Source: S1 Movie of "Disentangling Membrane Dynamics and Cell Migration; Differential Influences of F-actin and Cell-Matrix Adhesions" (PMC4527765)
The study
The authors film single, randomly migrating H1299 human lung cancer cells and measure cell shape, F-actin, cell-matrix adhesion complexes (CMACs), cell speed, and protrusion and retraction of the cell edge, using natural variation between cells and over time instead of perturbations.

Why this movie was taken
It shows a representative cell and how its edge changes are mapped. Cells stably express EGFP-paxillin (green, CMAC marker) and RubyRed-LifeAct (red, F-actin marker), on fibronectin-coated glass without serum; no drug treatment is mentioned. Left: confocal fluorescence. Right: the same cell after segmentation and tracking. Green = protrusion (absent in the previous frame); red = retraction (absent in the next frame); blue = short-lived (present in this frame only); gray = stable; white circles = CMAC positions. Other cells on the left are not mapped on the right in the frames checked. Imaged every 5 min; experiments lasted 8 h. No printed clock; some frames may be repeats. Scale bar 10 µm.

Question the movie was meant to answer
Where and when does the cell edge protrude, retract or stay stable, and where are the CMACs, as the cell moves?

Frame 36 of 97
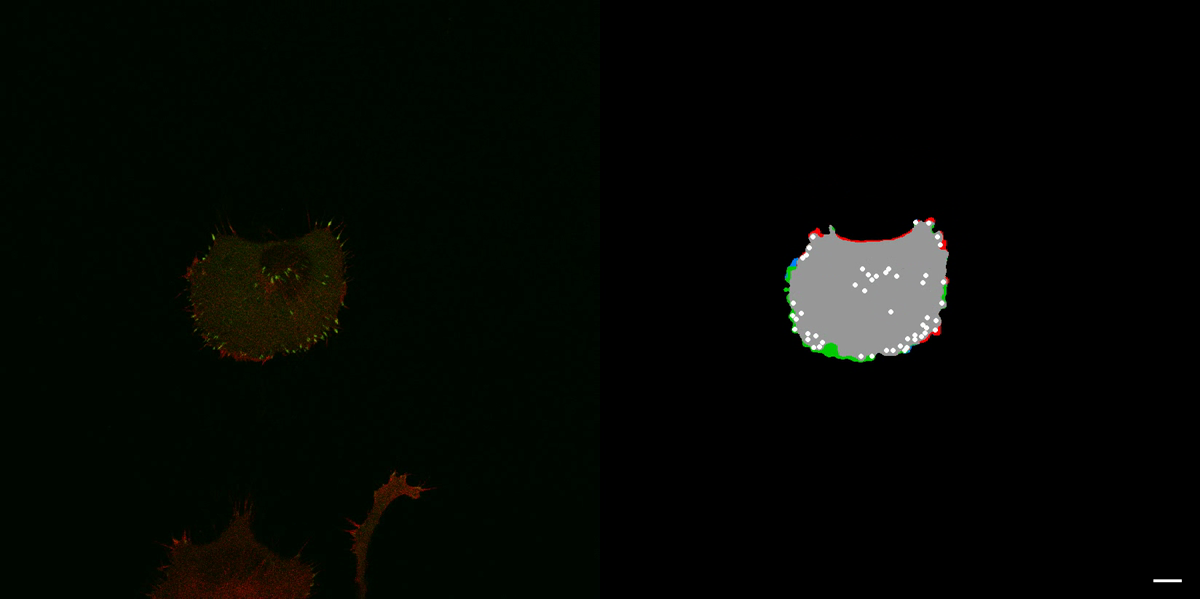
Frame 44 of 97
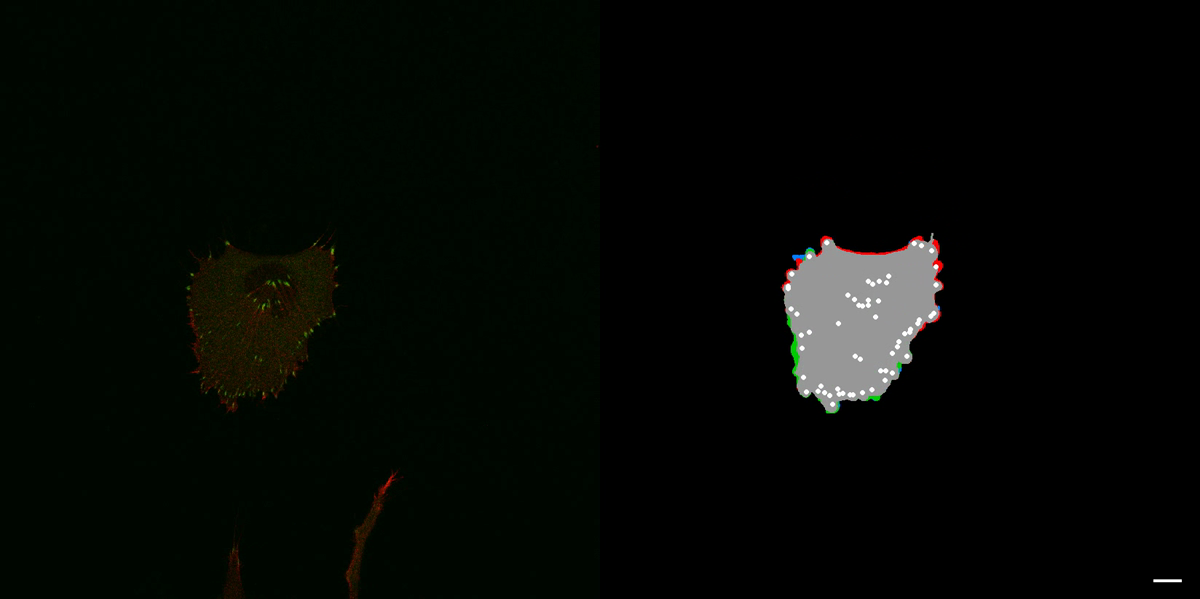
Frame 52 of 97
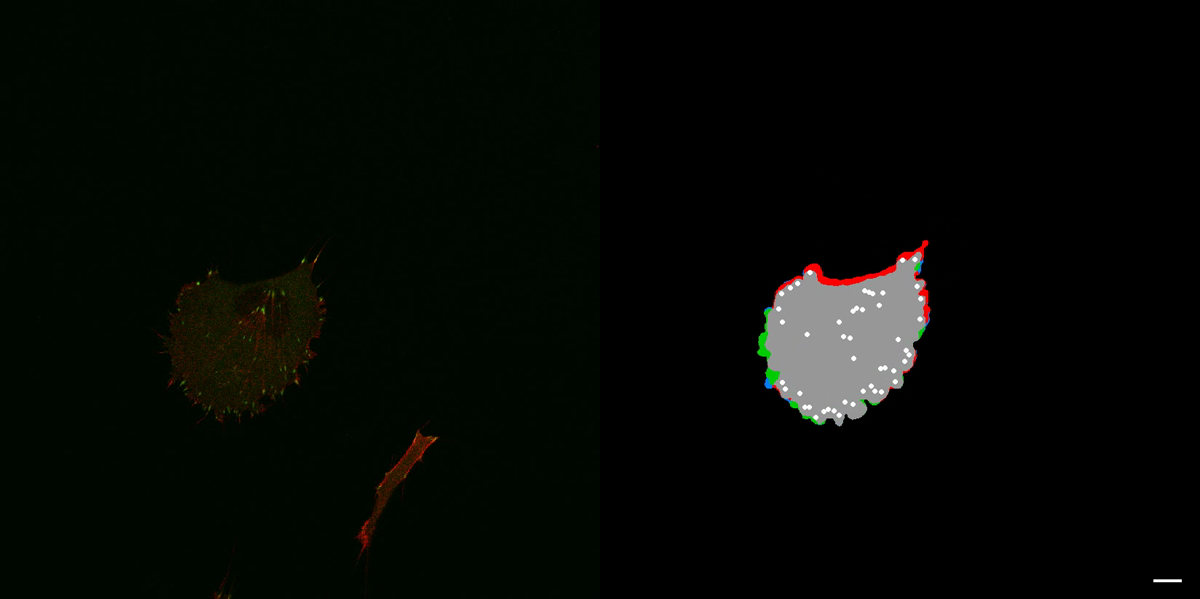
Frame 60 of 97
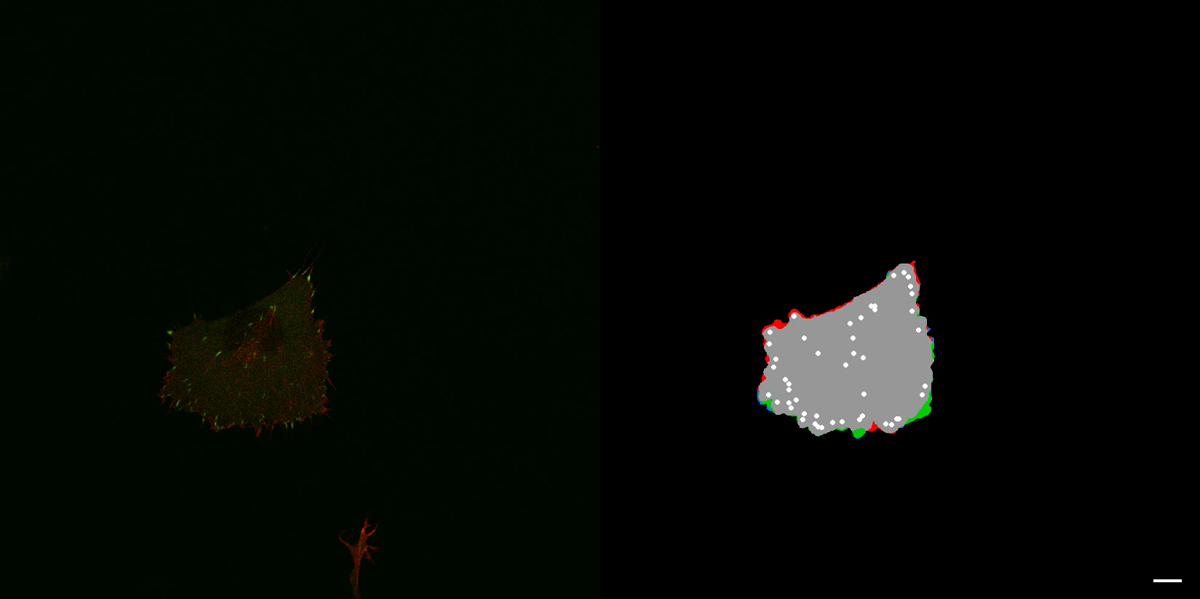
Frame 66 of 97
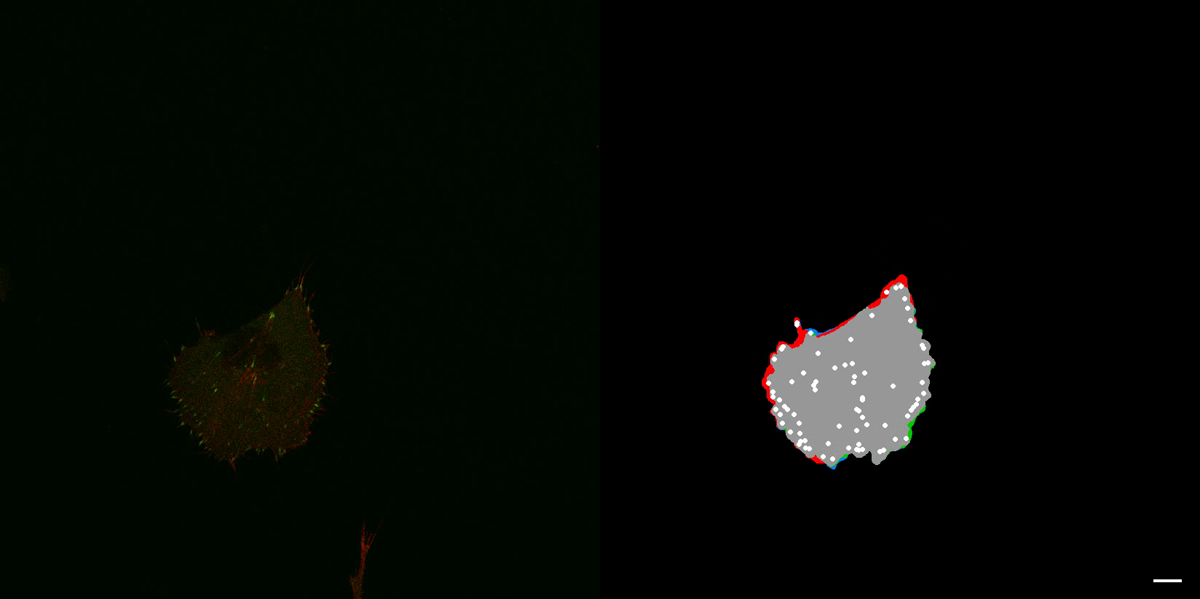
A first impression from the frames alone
Protrusion appears to travel around the cell rim as a lateral wave, from the front onto the flank and then rearward. Seen: a broad front sheet at frame 41 is followed by protrusion at one front corner (43), then on the adjoining flank (44-45), then higher on that flank (46), with only a thin trace nearer the rear at 48. By eye, the patch centre shifts roughly 20 µm rearward in about 25 min. A second sequence runs from the opposite front corner (55) to that flank (57, 59). Notes 5-7 called this pulses and side switching. Established: excitable Rac/PI3K/actin systems can support lateral protrusion waves. Inference: the side switches may be one activity patch moving along the rim, not independent regions competing. Imaging every 5 min could also create apparent motion from unrelated bursts.

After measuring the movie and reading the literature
Protrusion shifts from cell front to flank
In one episode of this film of a crawling cancer cell, the stretch of edge that pushes outward moved from a front corner back along one side at about 1.2 micrometres per minute, but filming every 5 minutes cannot tell a travelling patch from neighbouring bursts, and the rest of the film shows no clear repeat.

The claim is that protrusion runs round the rim of this H1299 cell as a lateral wave, from the front, round a corner and back along a flank.

The test that matters most came out against a general rule. When I leave out the frames that suggested the idea (about 38-62), the mapped cell shows no significant rearward shift of protrusion (p = 0.65 at 5 minutes, 0.12 at 10). The decisive test, imaging every few seconds with a Rac or PI3K reporter, cannot be run on these films.

One of the two proposed episodes is nevertheless there. After a broad front sheet in frame 41, protrusion appears at the left front corner in frame 43 and then further back in each of 44-47, from +42 to +95 degrees from the front. On the dish it moves 24-25 µm in 20 minutes, about 1.2 µm/min, and the raw images show actin-rich edge at those sites. Frame 42 breaks the link to the front sheet. The second episode is a large right-corner burst (56), the adjoining flank (57), then scattered patches (58-59). In shuffled frames, equally good runs occur in 7-30% of windows for the first and 40% for the second, so 0 of 2 stands on its own.

With all frames included, the next protrusion tends to lie 10-20 degrees rearward, more than the 2.5 degrees per frame of passive drift, but the selected frames carry this. Of four other testable cells, one agrees: the tracked cell of S2 Movie (p = 0.002 and 0.004; block test 0.005 and 0.014, mostly its second half). Both S3 cells and the S1 neighbour do not reach significance. Resegmenting weakens the result, LifeAct alone shows no directional persistence, and the last third of the film shows none. Filling of concave shoulders does not account for the statistical bias, though it may explain frame 43.

My reading: one ordered episode, possibly one patch moving (0.4), in a cell that mostly protrudes in no fixed order. Mechanism is untested.

The source paper sums protrusion area per cell; Figs 1-2 and S1-S3 contain no map of edge position against time. Protrusion travelling along the rim is already described for motile cells generally (PMC3914813) and for Dictyostelium (PMC3305346). What is left as new is the cell type. A perimeter kymograph over the paper's 122 cells would settle whether the bias is general.

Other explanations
1) Unrelated bursts joined by eye at 5-min sampling. For: shuffled runs 7-30% and 40%; mapped cell not significant outside 38-62. Against: S2 tracked cell. About 0.45 for 43-47; favoured for 55-60.
2) Shoulder filling: a front sheet leaves a concave corner which then fills. Tested now: removing local concavity of the outline does not lower the rearward asymmetry (main 0.79 to 0.80 and 1.12 to 1.14; S2 cell 1.10 to 1.13 and 1.32 to 1.35), and concavity hardly predicts protrusion in the mapped cell (r = 0.02 and 0.09), though it does weakly in others (r up to 0.23). The correction is linear and whole-film, so filling in frame 43 alone (visible step) remains possible. About 0.15.
3) Passive drift as the cell advances: 2.5 deg/frame against 10-20, and 43-47 moves on the dish. Under 0.05. The whole-flank dish asymmetry runs forward on both flanks, as front advance would give, so it does not support a wave.
4) Segmentation or marker artefact: patches are visible in raw images; under 0.05 for the event, but resegmenting weakens the statistics.
5) Cell turning: would cancel on folding the two flanks; under 0.05.

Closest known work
Nearest opened: PMC3914813, a model paper that says protrusions travelling along the cell perimeter have been observed, citing Doebereiner 2006 (lateral membrane waves as a 'universal dynamic pattern of motile cells') and Machacek and Danuser (bulges travelling laterally along the edge, in a variety of cell types), with an excitable-actin mechanism. The cited originals were not opened. Same: lateral travel of protrusion. Left as new: only the cell type (H1299), and one episode.
PMC3305346 (opened): Dictyostelium protrusive activity shifts along the edge and curvature peaks run front to back on alternating sides, at least 21 um/min at 2-4 s sampling; side peaks are stationary on the surface in adherent cells. Here about 1.2 um/min and moving on the dish.
PMC7380942 (opened): MDA-MB-231 RhoA/Rac1 waves from front to rear; signalling and model, not rim tracking.
PMC3278835 (opened): whole-cell edge descriptors; no travelling protrusion in passages returned.
PMC6705860 (abstract only): actin waves and turns in microglia.

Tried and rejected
Mapped cell excluding about frames 38-62: not significant. First-half S2 cell: not significant. LifeAct rim kymograph: no persistence, p = 0.56. Dish-frame flank asymmetry: both flanks forward, dominated by advance. Direction persistence in other cells: S3 tracked p = 0.44, S3 neighbour 0.99, S2 tracked 0.97, S1 lower 0.06, S2 upper 0.003 but clipped by the image edge. Diagonal scan: best 5-frame run p = 0.002 but starts at frame 74; run counts p = 0.22, 0.03, 0.11 for lengths 3, 4, 5. Fixed-front test depends on assumed angle, p = 0.002-0.046. Many statistics were tried, so isolated p values of 0.01-0.05 should be discounted. Concavity correction changed nothing.

